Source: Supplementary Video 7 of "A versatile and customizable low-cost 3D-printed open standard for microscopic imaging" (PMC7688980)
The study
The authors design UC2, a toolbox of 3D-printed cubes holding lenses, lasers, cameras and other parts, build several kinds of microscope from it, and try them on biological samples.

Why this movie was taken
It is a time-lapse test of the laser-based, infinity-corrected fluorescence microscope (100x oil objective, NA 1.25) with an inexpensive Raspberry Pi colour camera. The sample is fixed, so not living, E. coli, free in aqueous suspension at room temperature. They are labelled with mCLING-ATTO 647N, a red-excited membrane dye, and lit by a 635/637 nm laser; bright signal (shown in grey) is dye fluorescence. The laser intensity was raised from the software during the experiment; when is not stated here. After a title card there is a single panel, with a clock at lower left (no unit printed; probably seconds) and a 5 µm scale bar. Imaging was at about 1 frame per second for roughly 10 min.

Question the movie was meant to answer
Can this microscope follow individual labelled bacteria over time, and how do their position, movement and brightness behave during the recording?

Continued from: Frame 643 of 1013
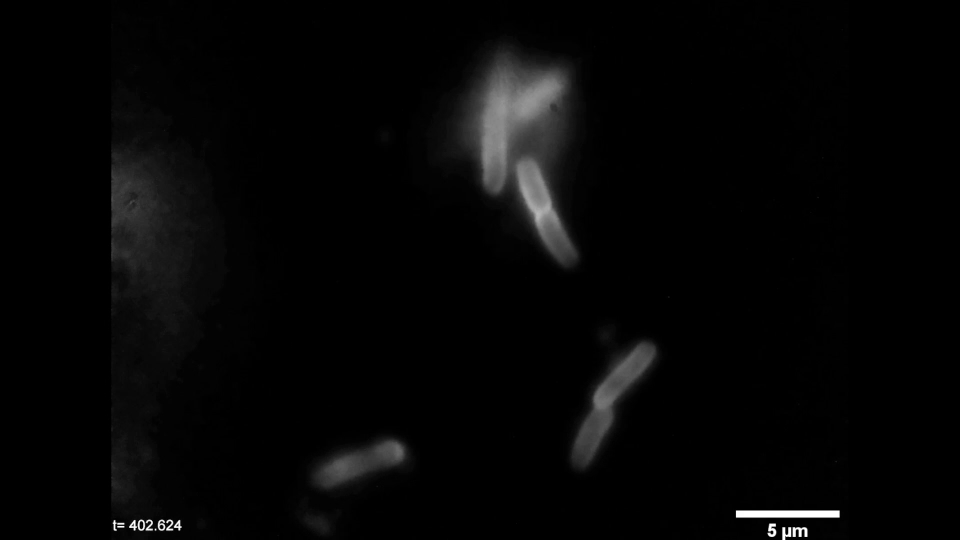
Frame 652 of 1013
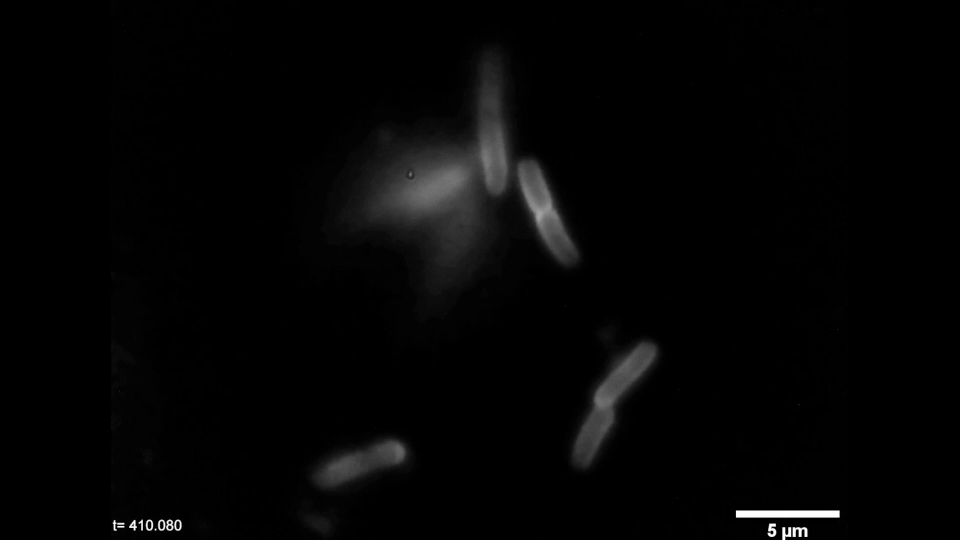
The passing bacterium was not captured; it stays suspended and moves on, so the tethered rod's brightening was borrowed light, as I suspected. The bright patch on that rod follows the overlap, from mid-length at t = 404 to the anchored pole at 406-407, and by t = 410 the rod is back to a dim, even mCLING signal with its free end still blurred.

The visitor covers roughly 6-7 µm in 7.5 clock units, nearly 1 µm/s. That is more than diffusion alone would usually give, and the large defocused cell at the edge leaves in a broadly similar direction, so weak flow probably carries both. The visitor lingers near the anchored pole at 406-407, perhaps hindered by it, then shifts and turns by tens of degrees in the last step, as a loose rod should. Its second, fainter wing could be a joined partner cell or lens asymmetry away from focus.

The tethered rod wobbles only about 5° as the visitor passes and the other held cells do not move, so neither the flow nor any contact was strong enough to dislodge them.

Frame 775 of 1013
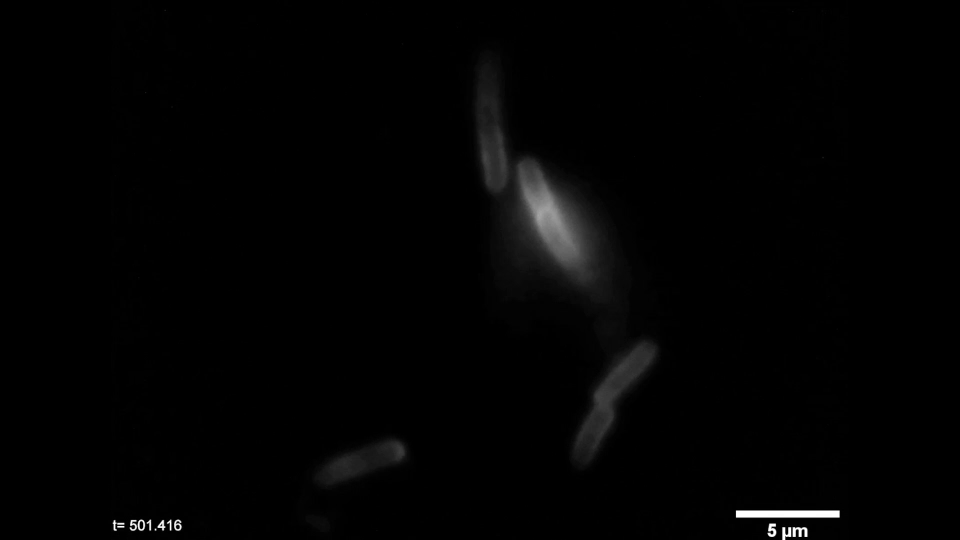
The held bacteria stay anchored for another 91 clock units while their mCLING signal slowly runs down. All of them dim, yet the middle pair's waist stays distinct, so defocus explains little of it. The visitors provide the control: at t = 486 a free rod or joined pair, about 7 µm long, far outshines the held cells although out of focus, and at t = 501 its light lies over the middle pair itself. The laser therefore still excites fresh dye strongly there, which points to bleaching of ATTO 647N in cells illuminated for minutes, not envelope breakdown or cell loss.

This visitor can be followed without a break from the edge near t = 473. Between t = 486 and 501 it moves about 9 µm at 0.6 µm/s and turns by some 50°, as flow and tumbling allow. The pair's outline shows through the glow, so its brightening is probably borrowed light; capture is unproven.

The tethered rod swings through about 20°, leaning farthest near t = 482, its lower pole nearly fixed. The pole thus remains only loosely restrained.

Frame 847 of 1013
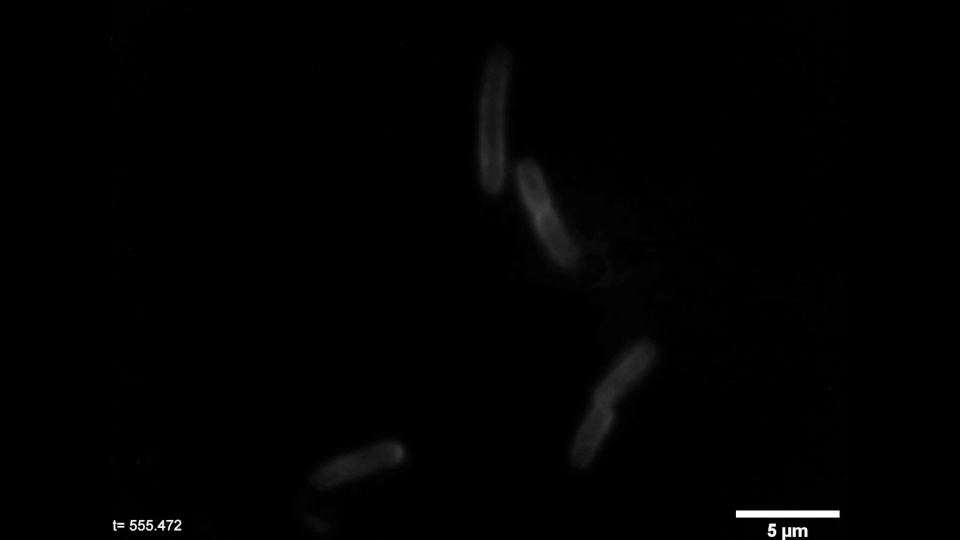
The visitor was not captured: it leaves the middle pair, which returns to its dim, even mCLING signal with the waist intact, confirming that the brightening was borrowed light. The free rod covers about 19 µm from t = 501 to 537 at roughly 0.4-0.6 µm/s, and its trace is last seen at the edge by t = 546. So steady a heading fits weak flow, while its angle rocks both ways by tens of degrees, as Brownian rotation would produce. It fades as it broadens, so it is probably moving away from the focal plane, with some bleaching. It overlaps the end of the single held rod between about t = 524 and 533 and passes on. From about t = 538 broad, faint glow from other strongly defocused cells enters from the opposite edge and reaches the two pairs.

The tethered rod keeps wobbling through about 14° around its lower pole. By t = 555 its rims show along nearly its whole length, including the usually blurred free end. The rod may lie flatter, but the middle pair's waist softens at the same time, so a small focus shift onto a tilted cell is likelier. All held cells stay anchored and dim overall, consistent with continued bleaching.

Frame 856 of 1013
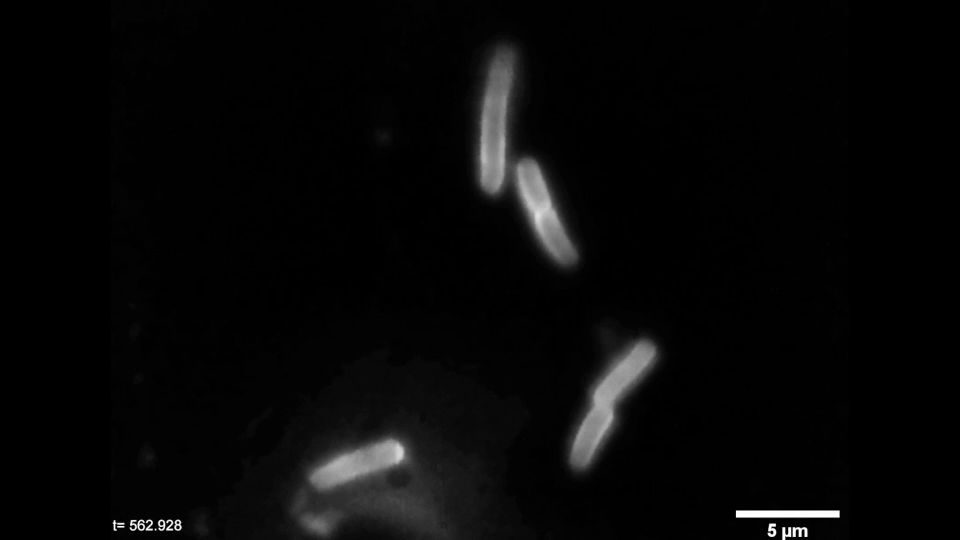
The bacteria have not changed, but their excitation has. Between t = 555.5 and 556.4 all the held cells brighten several-fold, and the faint tail beside the single rod and dim, stationary specks brighten with them. So abrupt a rise, with no movement, fits a second increase in laser power, though camera settings could contribute. The envelopes therefore still hold plenty of unbleached ATTO 647N, so the earlier slow dimming left many dye molecules intact. By t = 562.9 the signal has fallen steadily while the waists stay distinct. Unlike the delayed fall after the first step, this decline fits faster bleaching under stronger light.

A huge ring travels roughly 10 µm toward and past the single rod, about 1.5 µm/s, while the anchored cells stay put. It is probably a strongly defocused cell carried by flow. Small dark outlines stay fixed in its glow and are probably dust, not unlabelled bacteria.

The tethered rod swings about 10° one way and back between t = 559 and 563, so the brighter light leaves its loose polar tether intact.

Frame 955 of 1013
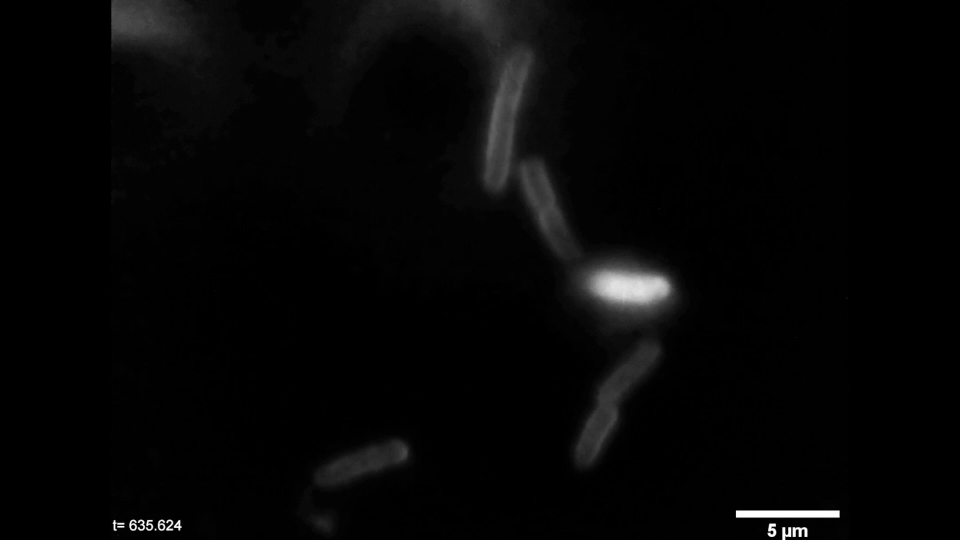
Bleaching now dominates the held bacteria. After the second excitation step their mCLING signal falls about 2.5-fold by t = 606 and then declines more slowly, as expected when strong light first destroys a large share of the remaining ATTO 647N. The rods stay anchored, and their rims and waists remain distinct, so the envelopes have not visibly broken down. A strongly defocused cell drifts past the held ones near t = 576-588 without disturbing them.

A free rod again serves as the control: entering at the edge by about t = 600-603, it is far brighter than the held cells, so excitation is still strong and fresher dye still responds. From t = 610 it travels about 9 µm at 0.7 µm/s, then 4-5 µm at 0.4 µm/s, turning roughly 15° and then 50°. By t = 635.6 its blurred end lies beside the middle pair's lower pole. Drag near the glass or contact could explain the slowing and turn, but weaker flow and diffusion could too, so capture is unproven.

The tethered rod stays within about 6° until near t = 626, then leans by up to about 15°.

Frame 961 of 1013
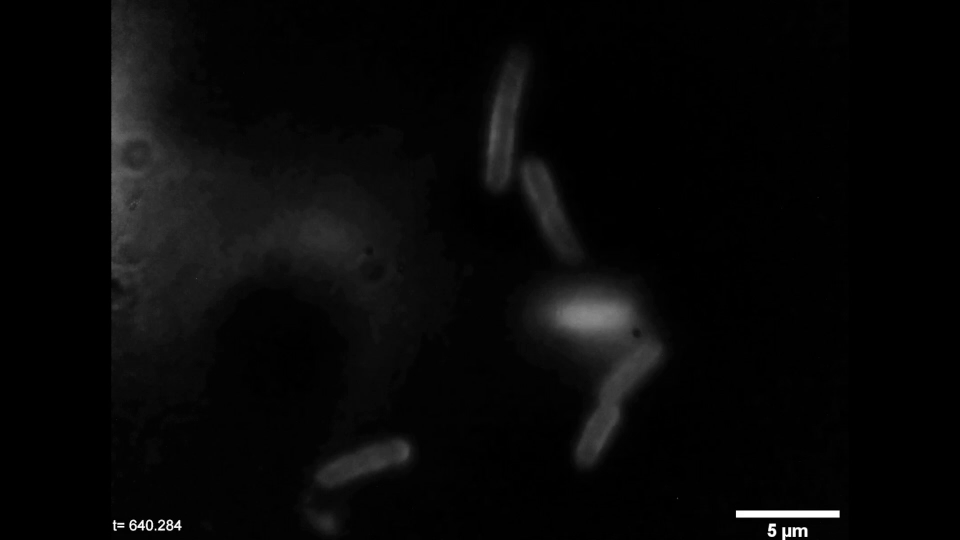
The visiting bacterium was not captured. It lingers beside the middle pair, moving only about 1 µm while rocking by some 10-15°, then shifts about 1.7 µm toward the lower-right pair after t = 638.4. While it lingers, its end nearest the pair's pole is blurred and its far end sharp, so it is probably tilted, and the apparent meeting of poles may be overlap at different depths. The whole rod then blurs and dims sharply while the held cells keep their signal, which fits movement out of focus rather than a laser change.

Meanwhile a strongly defocused cell travels roughly 13-15 µm, about 3 µm/s, in a broadly similar direction to the visitor's 0.5 µm/s. With the anchored cells stationary, this supports depth-dependent flow: water near the glass should move slowest.

The tethered rod swings about 9° and mostly back around its lower pole, so its hold remains loose.

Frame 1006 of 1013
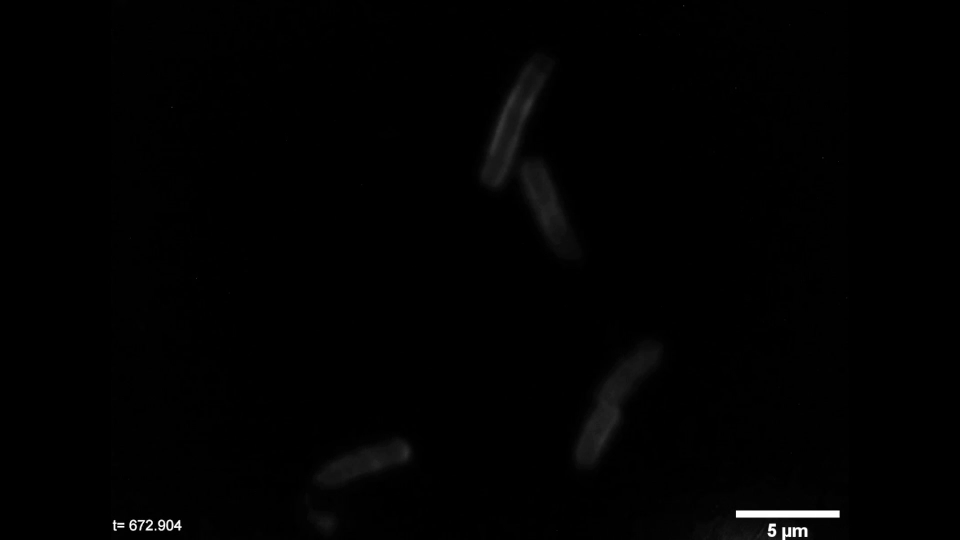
The visiting bacterium again escapes capture, while the tethered rod makes its widest recent swing. The visitor travels about 14 µm in 22 clock units at 0.35-0.9 µm/s, rocking by tens of degrees, so weak flow plus diffusion still fits. It lies close beside the lower pole of the lower-right pair between about t = 643 and 649, overlaps the single held rod's pole at t = 656, then sharpens beside that rod at t = 662.7 and is gone by t = 668, while both held neighbours keep their places. Its brightness recovers as it sharpens, so much of its earlier fading was defocus. The dark line crossing it at t = 646 is probably dust; a septum should carry mCLING.

The tethered rod leans to about 28° from upright near t = 648, swings back through roughly 32° by t = 655, then returns to about 23°. Its free end travels over 3 µm while its lower end moves about 0.6 µm, which confirms a loose polar hold. The free end shows sharper rims at the first extreme and now, suggesting changes in tilt too.

All the anchored cells dim further, mainly through bleaching. Every close approach followed so far has ended without demonstrated attachment.

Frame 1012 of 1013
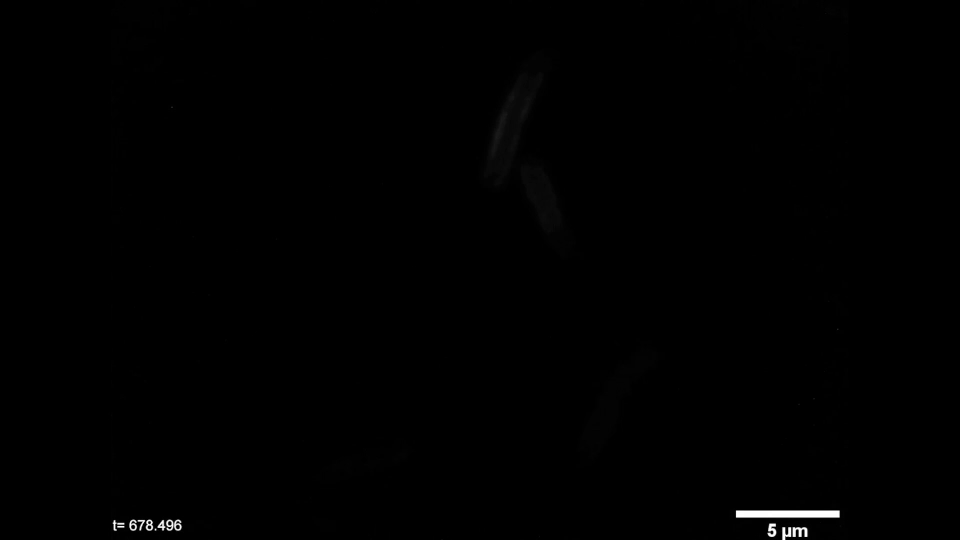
The bacteria stay anchored to the end and no visitor arrives, but their excitation light collapses. The tethered rod leans about 8° further between t = 672.9 and 674.8, to some 31°, swings only about 4-6° back and stays leaning, while mCLING still outlines the rods at nearly steady brightness. Within one clock unit, by t = 678.5, every cell then goes almost dark in place: the upper two keep roughly 30% of their signal and the lowest under about 10%. That is too abrupt for bleaching, envelope loss or detachment, and the printed scale bar keeps its brightness, so it is not a film fade. The laser was probably switched off or cut during a row-by-row readout, with the upper rows read first.

That order would make a rise in power reach the lower cells first, so the cause of the upper rod's early brightening at t = 313 remains doubtful; uneven illumination may have contributed.

Overall, the movie demonstrates lasting physical attachment and passive motion in dead cells, but not the moment any cell was captured.

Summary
Fixed *E. coli* cannot swim, so every movement here is passive. Brownian motion turns free rods, weak flow probably carries them, and physical adhesion holds others. The first free cells crossed the field at roughly 1-3.5 µm/s (clock units taken as seconds); later visitors near the held cells moved at about 0.3-1 µm/s. Before t = 114 the whole view also changed abruptly several times (near t = 19, 58-66, 110 and 113), probably because the stage or focus was moved. One blurred cell kept its place from about t = 76 to 109, until such a change. Held bacteria then came into focus together, and from t = 130 to 678 they stayed anchored while one pivoted around its lower pole. Visitors overlapped held cells near t = 213, 246, 265, 366, 404, 501, 528, 636 and 656, but each one moved on.

mCLING outlined the envelopes throughout. Its signal jumped near t = 313-315 and t = 556, probably as laser power rose. It fell in uniform steps at t = 320-324, probably because power or gain was reduced, and otherwise ran down mainly through ATTO 647N bleaching. At t = 678.5 all cells went almost dark in place, probably because excitation was cut.

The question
The movie answers partly. It clearly shows that this microscope can follow individual anchored bacteria for about nine minutes (frames 376-1012), resolving rims, waists and swings of a few degrees. Free cells can be followed for tens of seconds, about a minute at best, before they leave or defocus. Their directed paths and changing angles fit flow plus diffusion (frames 454, 847, 1006). Brightness mixes laser power (frames 538, 856), bleaching (frames 775, 955), focus and overlap, so it does not measure dye content. The title's "attaching" is not demonstrated: cells are seen attached, but no capture is seen.

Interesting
1. The upper rod stays held by one pole for over 500 clock units, ranging from about 6° on one side of upright to 31° on the other, with single swings of up to about 32°. Long quiet spells (t = 264-350) alternate with wide swings. Its pole may be stickier, or may simply have touched first. Single-pole tethering is fairly certain, its cause unknown. Scoring contact sites on many rods, with pole-age or surface-appendage markers and coated versus bare glass, would test this.

2. The middle and lower-right pairs have narrowed junctions crossed by mCLING. They may be sisters fixed late in division. I am moderately confident for the middle pair, less so for the bent one, where two cells may merely touch. FtsZ and DNA labels with super-resolution imaging could decide.

3. A faint curved tail lies by the single rod's pole (frames 388, 523) and brightens with the laser at t = 315 and 556, so it probably carries dye. It could be shed membrane, a damaged cell or a dim neighbour; I am unsure which. DNA staining and electron microscopy of the same cell would distinguish these, and unfixed controls would test for a fixation artefact.

